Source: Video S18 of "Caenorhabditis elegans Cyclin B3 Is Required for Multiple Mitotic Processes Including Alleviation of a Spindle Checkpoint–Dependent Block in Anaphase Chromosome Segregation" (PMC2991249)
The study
The authors deplete CYB-3 and other proteins by feeding worms double-stranded RNA (RNAi), and film meiosis and the first mitosis in early embryos, looking at chromosomes, spindle, spindle checkpoint proteins and dynein.

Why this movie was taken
It is a comparison condition. The one-cell embryo comes from an OD110 hermaphrodite treated with smc-4 RNAi; SMC-4 is a condensin subunit needed for mitotic chromosome condensation. The strain expresses GFP::MDF-2 (worm Mad2, a spindle checkpoint protein) and mCherry::histone H2B (chromosomes), but only the GFP channel (green) is shown, so chromosomes are not marked. Single panel, one embryo, lying with its long axis roughly vertical; which end is anterior is not labelled. Spinning disk confocal, 60x lens, z-sections 1 µm; the methods give 30 s between images. 19 frames, played at 2.5 frames per second. No clock or scale bar is printed.

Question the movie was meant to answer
Where is GFP::MDF-2 in an embryo depleted of SMC-4, and does its distribution change over time?

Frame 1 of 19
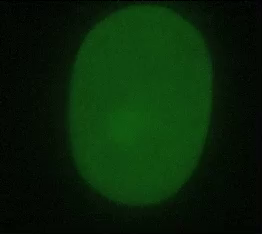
The one-cell C. elegans embryo is preparing for its first mitosis, with most of its GFP::MDF-2 still free in the cytoplasm. MDF-2, the worm Mad2, is a soluble checkpoint protein. In other work, kinetochores lacking proper microtubule attachment recruit it and convert it to a form that helps restrain the anaphase-promoting complex, delaying chromosome separation; once attachments form, it leaves. In normal worm embryos this signal is usually weak and brief, so little kinetochore enrichment is expected.

Depleting SMC-4 removes condensin, which compacts and stiffens chromosomes and helps the worm's chromosome-long holocentric kinetochores face opposite poles. The test is whether poorly condensed, probably tangled chromosomes are enough to draw MDF-2 to kinetochores and hold it there.

At this point MDF-2 fills the undivided cell almost evenly, with a faint, soft-edged enrichment slightly off-centre. The two-channel version of this same embryo identifies that zone as the joined pronuclei: histone fills it, soluble histone included, so the envelope is still closed. The histone is almost even, without the separate chromosome threads of the control embryo as its pronuclei join, which is what poor condensation should look like. No MDF-2 plate or bright foci are visible, so there is no sign yet of kinetochore recruitment.

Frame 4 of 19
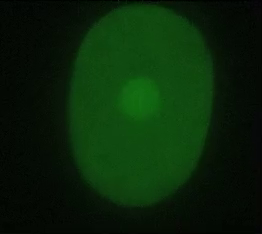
The embryo is concentrating MDF-2 in the joined pronuclei at its centre, just as the nuclear envelope begins to open. The zone brightens at each time point over about 90 s and its edge becomes clearer, so MDF-2 is gathering there faster than it leaves. In the two-channel version of this embryo, soluble histone stays in the nucleus for the first 60 s and starts to escape in the last 30 s, while MDF-2 keeps rising. MDF-2 is therefore probably being imported first and then retained in the former nuclear space. Other work reports Mad2 staying diffusely around worm mitotic chromosomes after breakdown (PMC13104992), and the smooth, filled disc fits such a pool better than kinetochore binding.

The zone also moved to the cell centre, mostly in the first 30 s. In other work, joined pronuclei are centred by dynein pulling on centrosomal microtubules.

The chromatin stays almost even inside the nucleus and only turns patchy at the end, a late and poor condensation that fits loss of condensin. No MDF-2 plate or foci stand out convincingly, so loss of SMC-4 has not yet produced clear kinetochore recruitment.

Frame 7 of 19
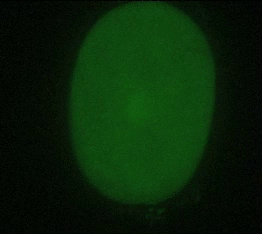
The embryo is losing its central MDF-2 pool while its chromosomes assemble a metaphase plate, with no sign of strong checkpoint recruitment to them. The pool keeps its brightness for the first 30 s as it begins to shrink, then dims and loses its sharp edge; by 90 s only a faint haze, about a quarter narrower, remains. The surrounding cytoplasm stays about as bright, so bleaching can't explain this.

The two-channel version shows soluble histone continuing to leave during these 90 s, while the chromosomes go from a curved band within the disc to a ragged plate across the long axis. The bright disc therefore outlasts the start of envelope breakdown, and MDF-2 is probably retained for a time around the forming spindle. In other work, envelope remnants surround the worm spindle until anaphase onset (PMC10355831), which could slow its mixing into the cytoplasm.

The pool shifts slightly along the long axis together with the chromosomes. It stays round rather than plate-shaped, and is only slightly brighter on the chromosomes than beside them, as in the control embryo. Condensin loss has not produced visible kinetochore enrichment so far.

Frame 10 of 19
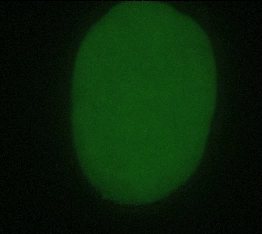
The embryo has dispersed its last central MDF-2 and is starting to change shape, which suggests it is leaving mitosis rather than being held by the checkpoint. The haze fades slowly for 60 s and then drops to the cytoplasmic level in the last 30 s. The cytoplasm itself hardly dims, which again favours MDF-2 mixing back over bleaching.

The cell surface stays smooth for the first 30 s, then flattens and forms shoulders and a small notch near both ends, most clearly in the last 30 s. In other work on worm embryos, cortical contractility starts at about the time of anaphase (PMC13104992), before the furrow cuts in. The two-channel version of this embryo agrees: the chromosomes stay as a short, ragged plate for 60 s, and in the last 30 s the mass stretches and turns toward the long axis, probably the first pull of anaphase.

The embryo thus passed through metaphase without a visible MDF-2 plate. The faint haze sits over the chromosomes and just beside them at levels like those in the control embryo, whereas CYB-3-depleted chromosomes hold about 1.6 times the surrounding MDF-2. Condensin loss therefore does not seem to cause strong, lasting kinetochore recruitment, though weak signal could be missed.

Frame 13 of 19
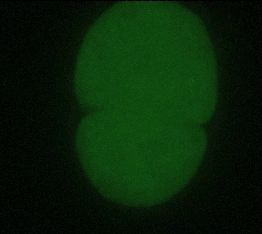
The embryo has begun anaphase and cytokinesis, so the checkpoint is not holding it in metaphase. The furrow indents one side of the cortex first, within 30 s. By 60 s the other side has folded in too, giving a slightly tilted furrow, and over the last 30 s the outer cleft deepens little. In other work on worm embryos, RhoA-driven actomyosin builds the ring around the equator, and one edge commonly ingresses before the other (PMC12013513). The shoulders at the ends have rounded out, probably as contractility concentrates at the furrow.

The furrow lies nearer one end, so the smaller half is probably the future posterior cell, P1. Cortical polarity and spindle displacement therefore seem to work without normal condensin.

Chromosome separation does not work normally. In the two-channel version, two chromatin masses appear as the first side indents, but a bridge joins them and crosses the furrow plane. They stay about a tenth of an embryo length apart, whereas control masses separate completely and already lie further apart at early furrowing. Tangled, poorly condensed sister chromatids probably resist the pull. MDF-2 stays evenly spread through both halves, with no plate, foci or re-forming nuclear pools, so this faulty anaphase draws no visible checkpoint signal.

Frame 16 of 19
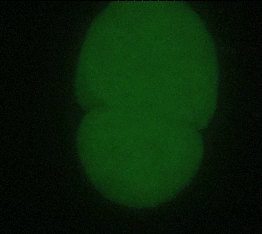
The embryo is continuing cytokinesis around a chromatin bridge, drawing apposed membranes inward more than widening the outer cleft. Dim lines that exclude MDF-2 run inward from both notches; within 60 s they suggest a faint, tilted partition, but a continuous boundary in the middle can't be confirmed. In other work on worm embryos, the furrow tip advances as a tight double membrane.

The two-channel version shows the daughter chromatin masses still joined across the division plane. They move no further apart, and the histone signal dims and spreads as the chromatin decondenses, so the nuclei are probably re-forming while still connected. The bridge is probably holding them near the partition. The furrow shows no clear regression, so the trapped chromatin has not visibly reversed division, although abscission can't be judged.

The smaller, probable P1 half rounds up on one side, leaving the larger half overhanging it, probably through cortical tension. MDF-2 remains diffuse in both halves, and no nuclear pools have returned. Isolated specks don't persist in place, so they aren't evidence of kinetochore recruitment.

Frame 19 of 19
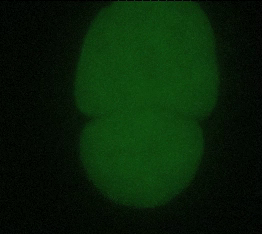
The embryo is settling into two cells still joined by chromatin, and MDF-2 is still diffuse in both. The tilted furrow levels out, mostly in the first 30 s, as the notches shift in opposite directions along the long axis, and the outer cleft deepens again over the whole 90 s. The larger, probable AB half now overhangs the rounding P1 half on both sides. Cortical tension is probably evening out the initially one-sided furrow.

Dim boundaries now slope inward from both notches, suggesting that P1 domes slightly into AB, perhaps through higher pressure in the smaller cell. The middle remains unresolved in MDF-2, and that is where the two-channel version shows the swelling daughter nuclei pressed against the division plane and connected by a chromatin neck. Complete closure can't be judged, but the furrow has not regressed.

No clear nuclear MDF-2 pools, plate or foci have appeared; the control embryo, a little earlier in its division when its movie ends, has none either. Over the whole movie, MDF-2 gathered in the joined pronuclei, lingered around the chromosomes after breakdown, dispersed and stayed diffuse. Condensin loss therefore produced no visible, sustained kinetochore recruitment or block to mitotic exit, even though the chromosomes failed to separate cleanly. Faint enrichment can't be excluded.

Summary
MDF-2 (worm Mad2) is a soluble checkpoint protein that can be recruited to improperly attached kinetochores, helping to delay anaphase. SMC-4 depletion should leave chromosomes poorly condensed. The two-channel version of this same embryo adds the chromosomes. At 0 s, MDF-2 filled the cytoplasm, with a faint, off-centre pool in the joined pronuclei. By 90 s the pool had moved to the cell centre and sharpened into a disc, as the nuclear envelope began to open. It lingered around the chromosomes while they formed a ragged plate, shrank to a haze by 180 s and had mixed into the cytoplasm by 270 s, when the cortex became contractile and the chromosome mass began to stretch. The cell furrowed on one side by 300 s and on the other by 330 s, with a chromatin bridge across the furrow plane. By 540 s the furrow was nearly level between unequal halves, and their nuclei were still joined. MDF-2 stayed diffuse in both. Complete closure of the furrow could not be seen.

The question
MDF-2 is mostly cytoplasmic, and its distribution does change: a weak nuclear pool (frame 1) peaks around envelope breakdown (frames 4–5), fades over the metaphase plate (frames 6–9) and is gone by frame 10. MDF-2 is then even through cytokinesis (frames 11–19). No plate or persistent bright foci appear. The control embryo gains and loses a similar pool (peak about 1.5 times the cytoplasm in both), whereas CYB-3-depleted chromosomes hold about 1.6 times the surrounding MDF-2. So SMC-4 loss caused no obvious, sustained kinetochore recruitment, although condensation and separation clearly failed. The first furrow came about 210 s after the MDF-2 peak in both this embryo and the control, so no delay is evident there. One embryo of each, sampled every 30 s, cannot exclude a modest delay or faint enrichment.

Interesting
1. MDF-2 lingers around the chromosomes until about anaphase (frames 5–9), and the control does the same, so this does not need condensin loss. Envelope remnants or spindle-region material may retain it; other work reports both remnants around the spindle (PMC10355831) and diffuse Mad2 around chromosomes after breakdown (PMC13104992). The timing is clear, the mechanism unknown. Photobleaching the pool while imaging lamin and tubulin would help separate them.

2. The chromatin masses stay about a tenth of an embryo length apart and bridged (frames 11–19), yet MDF-2 does not return to them and the furrow keeps deepening. Sister kinetochores may attach well enough to satisfy the checkpoint even when their arms are tangled, or the checkpoint may already be off once anaphase starts. The bridge is clear in the two-channel version; the cause is a guess. Adding a spindle poison to SMC-4-depleted embryos would show whether their kinetochores can still recruit MDF-2.

3. The furrow starts one-sided and tilted, then levels, mostly between frames 16 and 17. Cortical tension may correct the tilt as the cells round. I am confident of the shape change, less so of the mechanism. One-sided furrowing is common in worm embryos (PMC12013513), so condensin need not be involved. Imaging myosin and cutting the cortex with a laser, with and without SMC-4, would test both.

